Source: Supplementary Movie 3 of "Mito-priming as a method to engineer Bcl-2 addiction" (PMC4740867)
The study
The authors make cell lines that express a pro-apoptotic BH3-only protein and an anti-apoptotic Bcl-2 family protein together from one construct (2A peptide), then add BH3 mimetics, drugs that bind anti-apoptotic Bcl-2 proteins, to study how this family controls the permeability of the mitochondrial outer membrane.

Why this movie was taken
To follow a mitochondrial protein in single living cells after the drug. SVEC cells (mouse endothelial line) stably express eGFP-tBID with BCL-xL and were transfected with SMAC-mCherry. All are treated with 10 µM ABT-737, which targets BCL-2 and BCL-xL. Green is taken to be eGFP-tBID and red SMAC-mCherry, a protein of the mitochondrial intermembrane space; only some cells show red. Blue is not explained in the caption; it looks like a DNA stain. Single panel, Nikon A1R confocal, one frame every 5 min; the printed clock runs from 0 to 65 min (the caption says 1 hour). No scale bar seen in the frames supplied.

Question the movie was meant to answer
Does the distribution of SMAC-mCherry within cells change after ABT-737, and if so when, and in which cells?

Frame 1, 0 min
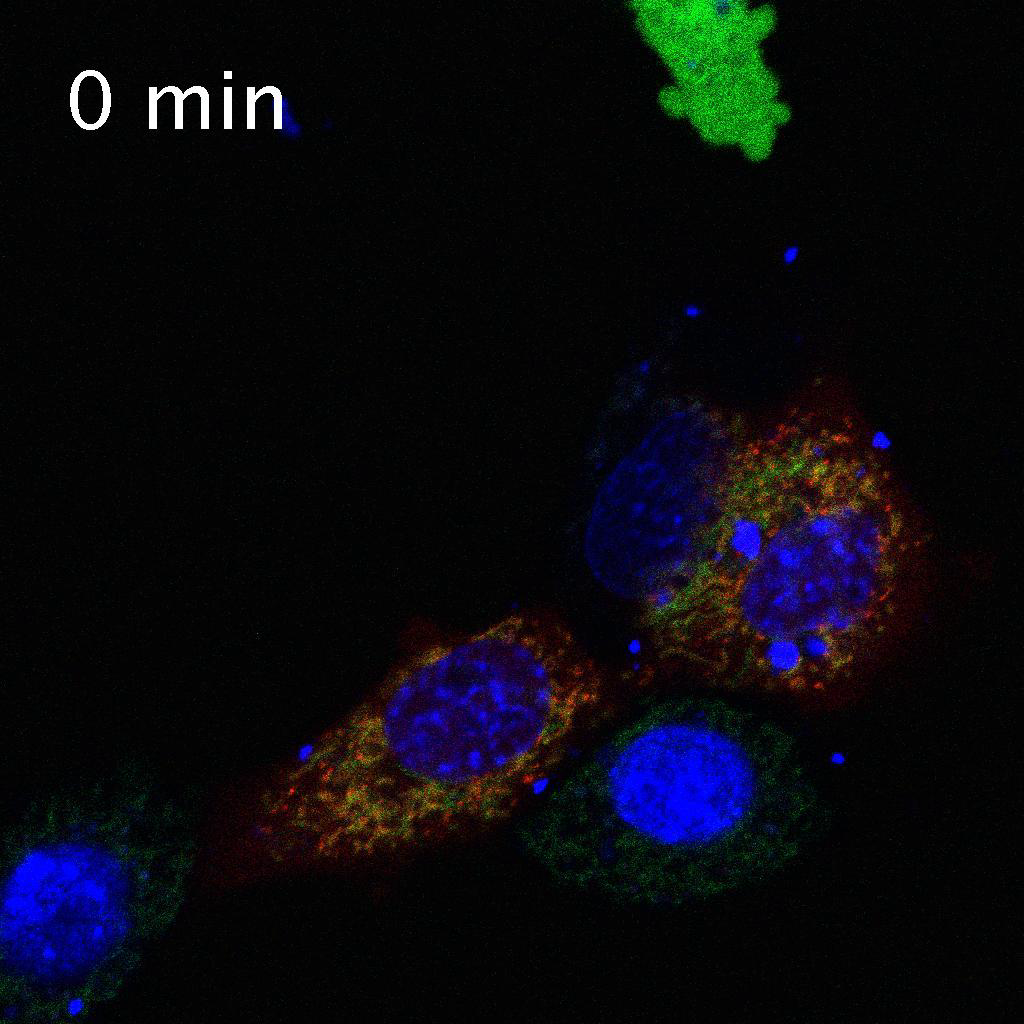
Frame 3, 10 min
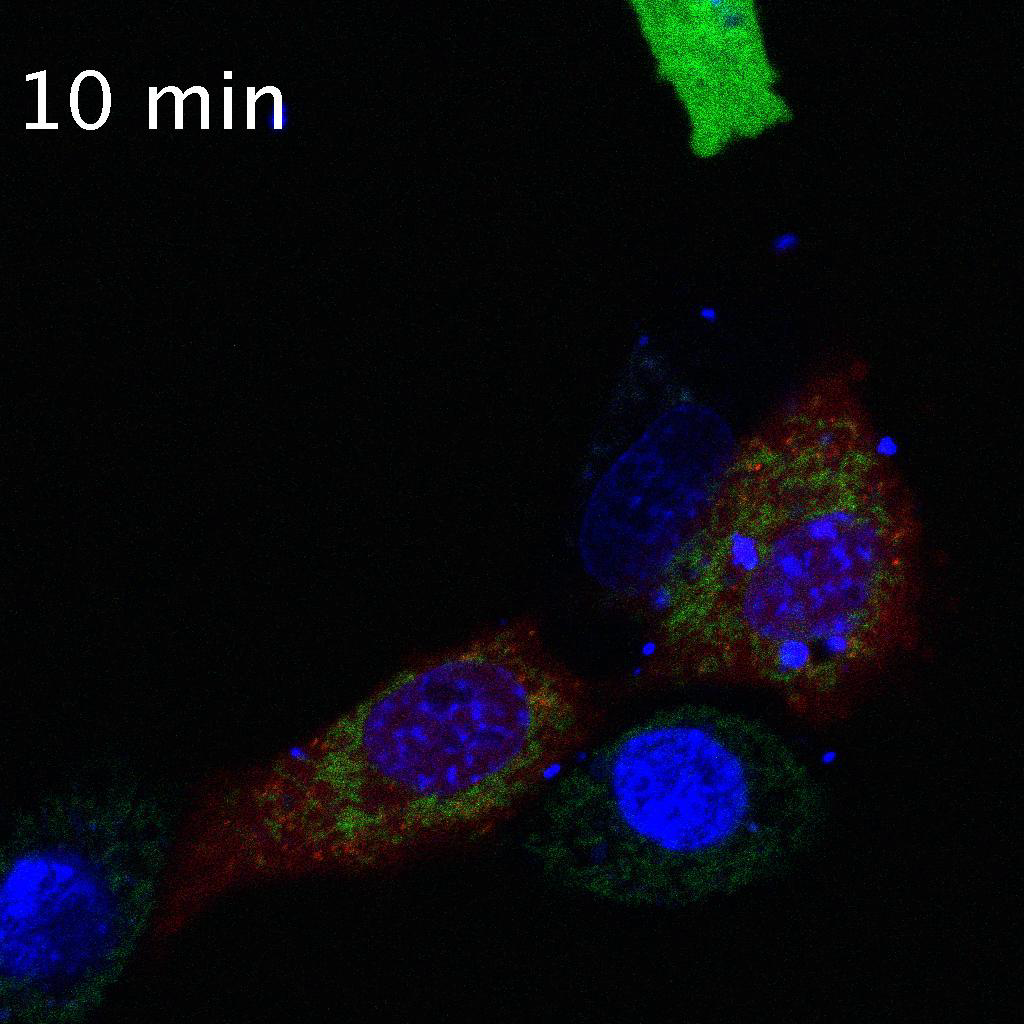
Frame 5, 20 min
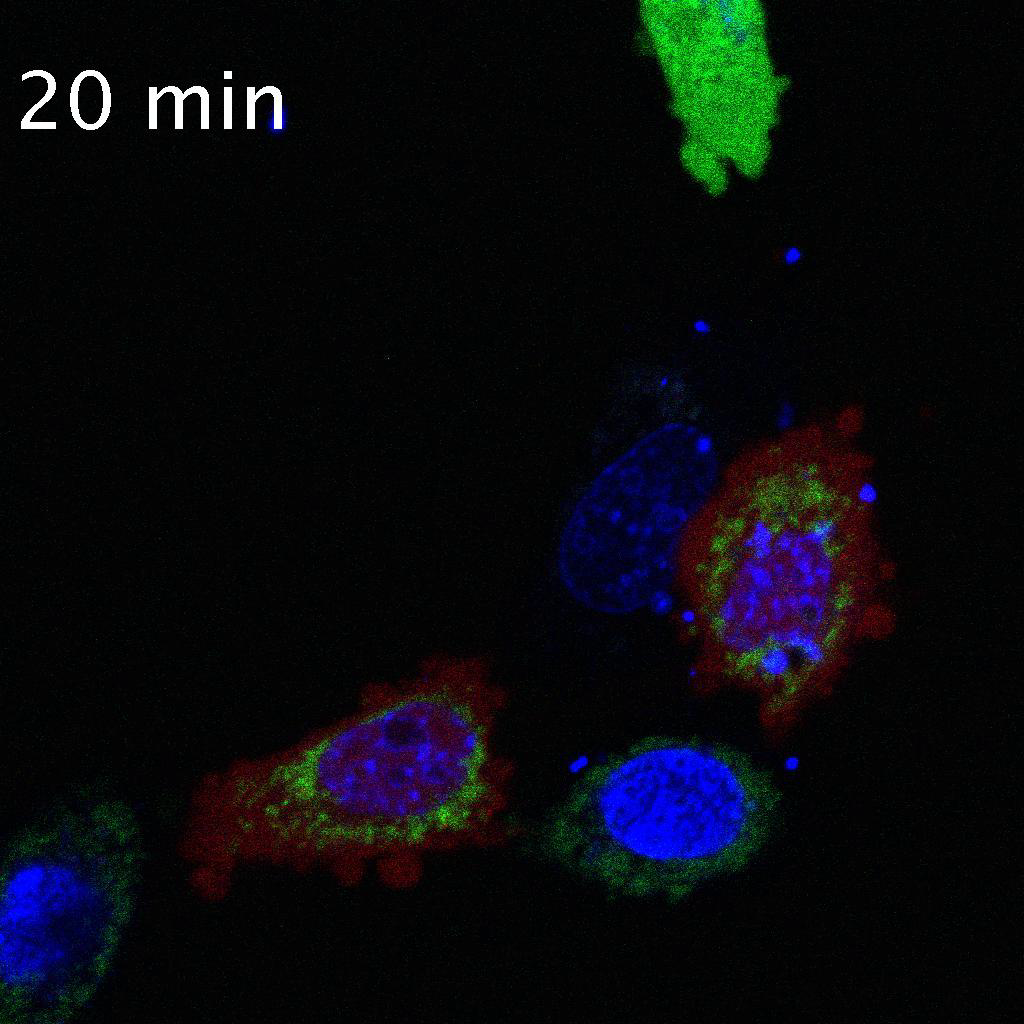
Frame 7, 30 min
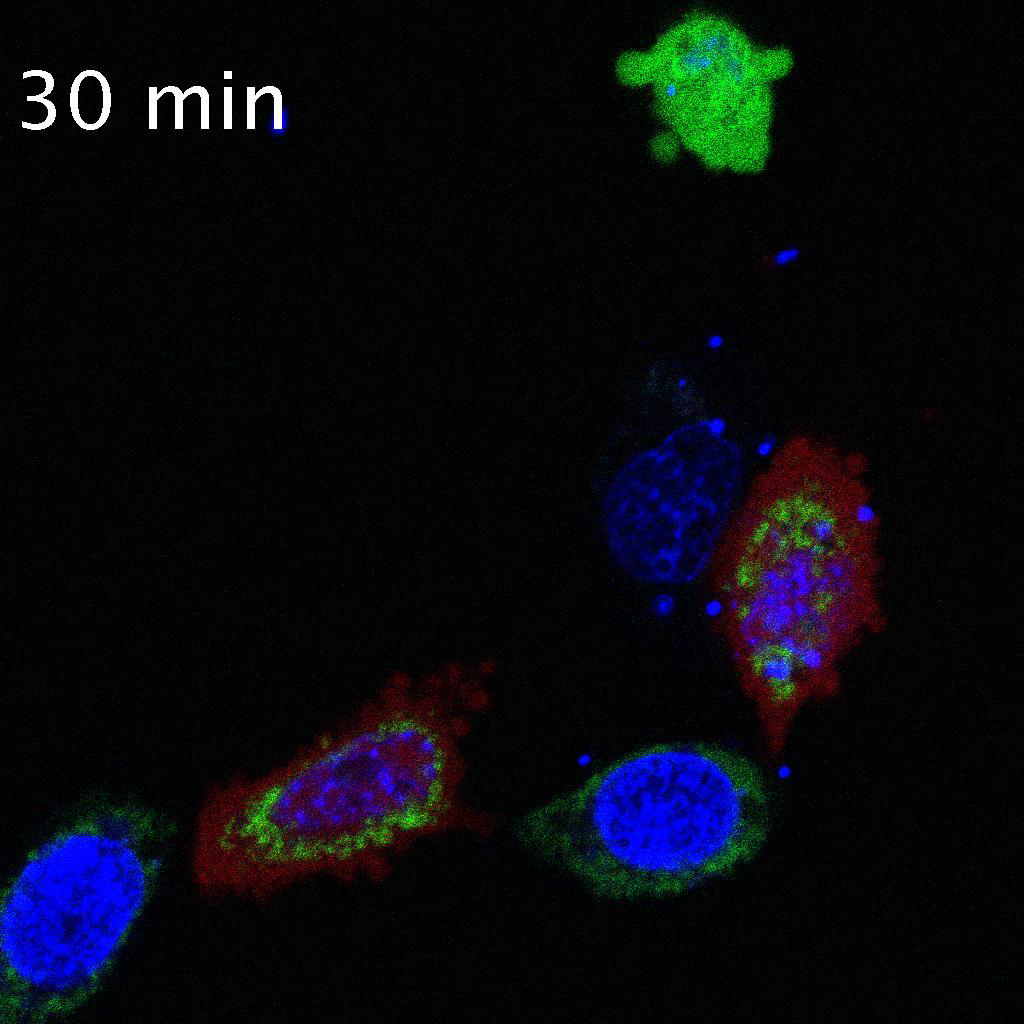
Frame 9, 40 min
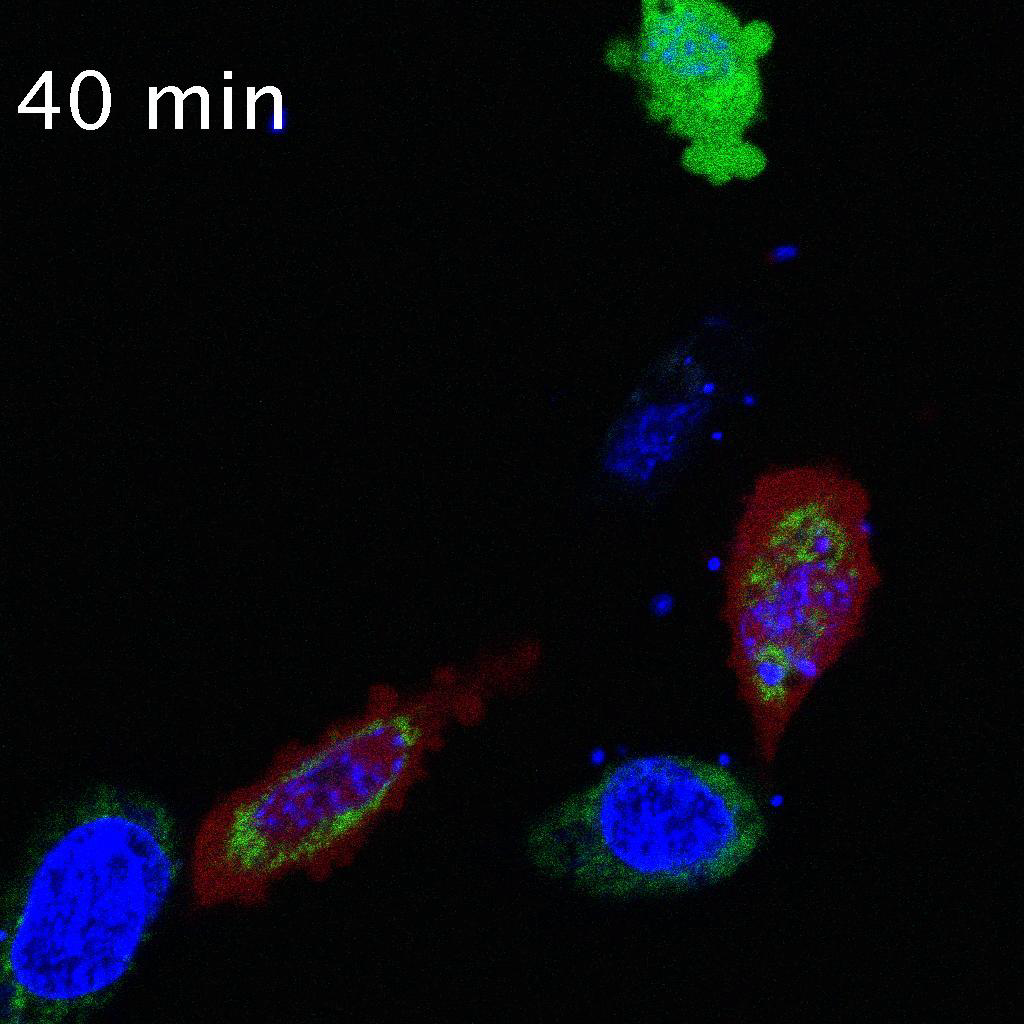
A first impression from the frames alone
Mitochondria seem to release SMAC in order of tBID content and position: perinuclear tBID-rich ones first, peripheral tBID-poor grains last. At 0 min most perinuclear mitochondria carry both tBID and SMAC, while a few peripheral grains carry SMAC with little tBID. At 5 min the SMAC-dominant grains stand out more. By 10 min the tBID-rich perinuclear mesh has lost most SMAC, yet bright SMAC grains remain mainly on the distal side, and a few faint ones persist there at 15 min. Notes 0-2 treated the remaining grains as incomplete release; the spatial and tBID bias was not described. Local tBID (with its BCL-xL partner) may set when each mitochondrion permeabilises once the drug acts, giving variation inside one cell. Alternatives: SMAC-loaded grains simply look tBID-poor because SMAC outshines eGFP, or they are aggregates or peripheral mitochondria at another depth.

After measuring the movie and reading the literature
Last mitochondria to release SMAC show less tBID
In both red cells of this movie, the mitochondria still holding the red SMAC protein ten minutes after the clock starts have a weaker green tBID signal than SMAC-holding mitochondria had at the start, but they are also smaller spots, so whether tBID, size or something else decides which leak last is untested.

When the outer mitochondrial membrane is permeabilised, SMAC escapes into the cytosol. Do all mitochondria of one cell do this together, and if not, which are last?

What cannot be decided comes first. Saying that tBID sets the order needs tBID per unit of mitochondrial mass, tracking of single mitochondria and an altered-tBID line. None is available: there is one plane, no matrix marker and 5-min sampling. Two tests went against the claim: retention by sector is unrelated to starting green in either cell, and with grains chosen by green alone the inverse link at 10 min holds in 1 of 2 cells. Blurred red at those grains is also flat across green terciles.

What is seen, in 2 of 2 red cells, is staggered release. SMAC grains fall from 72 to 66, 29, 9 and 3, and from 79 to 72, 26, 7 and 8, over frames 1-5, while nuclear red rises. Grains remaining at 10 min lie over dimmer green: 41.5 falls to 23.6 and 41.1 to 27.1; allowing for clustering, the intervals for the fall are 8.0-26.8 and 0.1-24.3. Even fading would have left the reddest grains, whose green is 42.4 and 48.0, so it is not the sole cause. Bright green does not hide red grains: injected ones are recovered at 93-100% everywhere.

The late grains are smaller too, 42 v 55.5 and 35.5 v 54 pixels, although thinning of crowded grains could contribute. A small mitochondrion is dim in green without being poor in tBID per membrane area. A published model with Smac-GFP data says small mitochondria resist longest. Size therefore rivals tBID, and I rate it higher.

The positional half is not established. Late grains lean outward in the elongated cell, but position adds nothing at constant green; the round cell depends on threshold, and one of its outer wings lost SMAC first. The 15-min grains are near noise.

The source paper uses the movie as a readout of SMAC release and calls death synchronous. All six figures and Supplementary Fig. 1 were viewed and show nothing on order within cells. The nearest paper shows that mitochondria with more BCL-2, BCL-xL or MCL-1 are those that open in sub-lethal permeabilisation under the same drug. What is left as new is narrow: dim-tBID grains last, during complete release, in two cells. Imaging at 10-20 s in z-stacks with a matrix marker would separate tBID from size.

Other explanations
1. Local tBID-BCL-xL density sets the order. FOR: inverse relation appears only during release in the elongated cell (rho 0.15, 0.01, -0.38, 0.05 in frames 1-4); a study of ABT-737 finds mitochondria with more BCL-2 proteins open first. AGAINST: round cell not significant, sectors null, size confounded. About 0.25.
2. Starting heterogeneity: a pre-existing set of SMAC-positive, low-green grains lasts for another reason. FOR: 14 of 72 and 24 of 79 frame-1 grains are already as dim in green as the late median, enough to supply the dim half of the late set. AGAINST: the reddest frame-1 grains are not dim in green, so high SMAC content alone fails. Lasting aggregates are unlikely because almost all vanish by 15-20 min. About 0.2.
3. A wave from a starting point, with tBID incidental. FOR: outer bins keep more in the elongated cell. AGAINST: not in the round cell; grains remain at both ends; 5-min frames cannot exclude a fast wave. About 0.12.
4. Artefact. Bleed-through of green into red (slope 0.18-0.23 in dim red-negative cells) acts against the finding; injection negative; nuclear red rises, so not bleaching. Depth of focus cannot be excluded in a single plane. About 0.08.

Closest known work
PMC9616799 (opened): nearest. Live HeLa with Scarlet-tagged BCL-2, BCL-xL or MCL-1, Omi-GFP and MitoTracker under ABT-737: mitochondria that lose Omi have higher local BCL-2 proteins, and BAX. Same: the local level of a Bcl-2-family protein goes with which mitochondria in a cell open. Differs: sub-lethal, partial release and anti-apoptotic proteins; here complete release and a labelled BH3-only activator.
PMC12717247 (opened): model of MCL-1/BAK/tBID; at higher stress small mitochondria escape more, and in Smac-GFP MCF-7 data those resisting were among the smallest. Same: small ones last, as the area measure suggests here. Differs: tBID is modelled, not imaged.
PMC4352766 (opened): minority MOMP under ABT-737 with Smac-mCherry release; no local tBID or position in the passages read.
PMC8106609 (opened): review; no such order in the passages read.
LEFT AS NEW: only that dim-tBID grains are last during complete drug-triggered release, in two cells. Within-cell waves are recalled from older papers; no open copy surfaced.

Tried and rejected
- First detector gave position effects at 15-25 min; the same bias is present after release is complete, so it is noise.
- Correlation over red and green grains together (-0.53, -0.41 at 10 min) rejected: frames 5-6 give -0.58 to -0.79 from noise.
- Sector retention: null.
- Uniform-fading null and high starting SMAC: tested and rejected as sole causes.
- A check stopped with a script error after the first cell; rerun whole as a check.
- Other movies: no SMAC channel.
- Single-grain tracking not attempted: the network rearranges between 5-min frames.

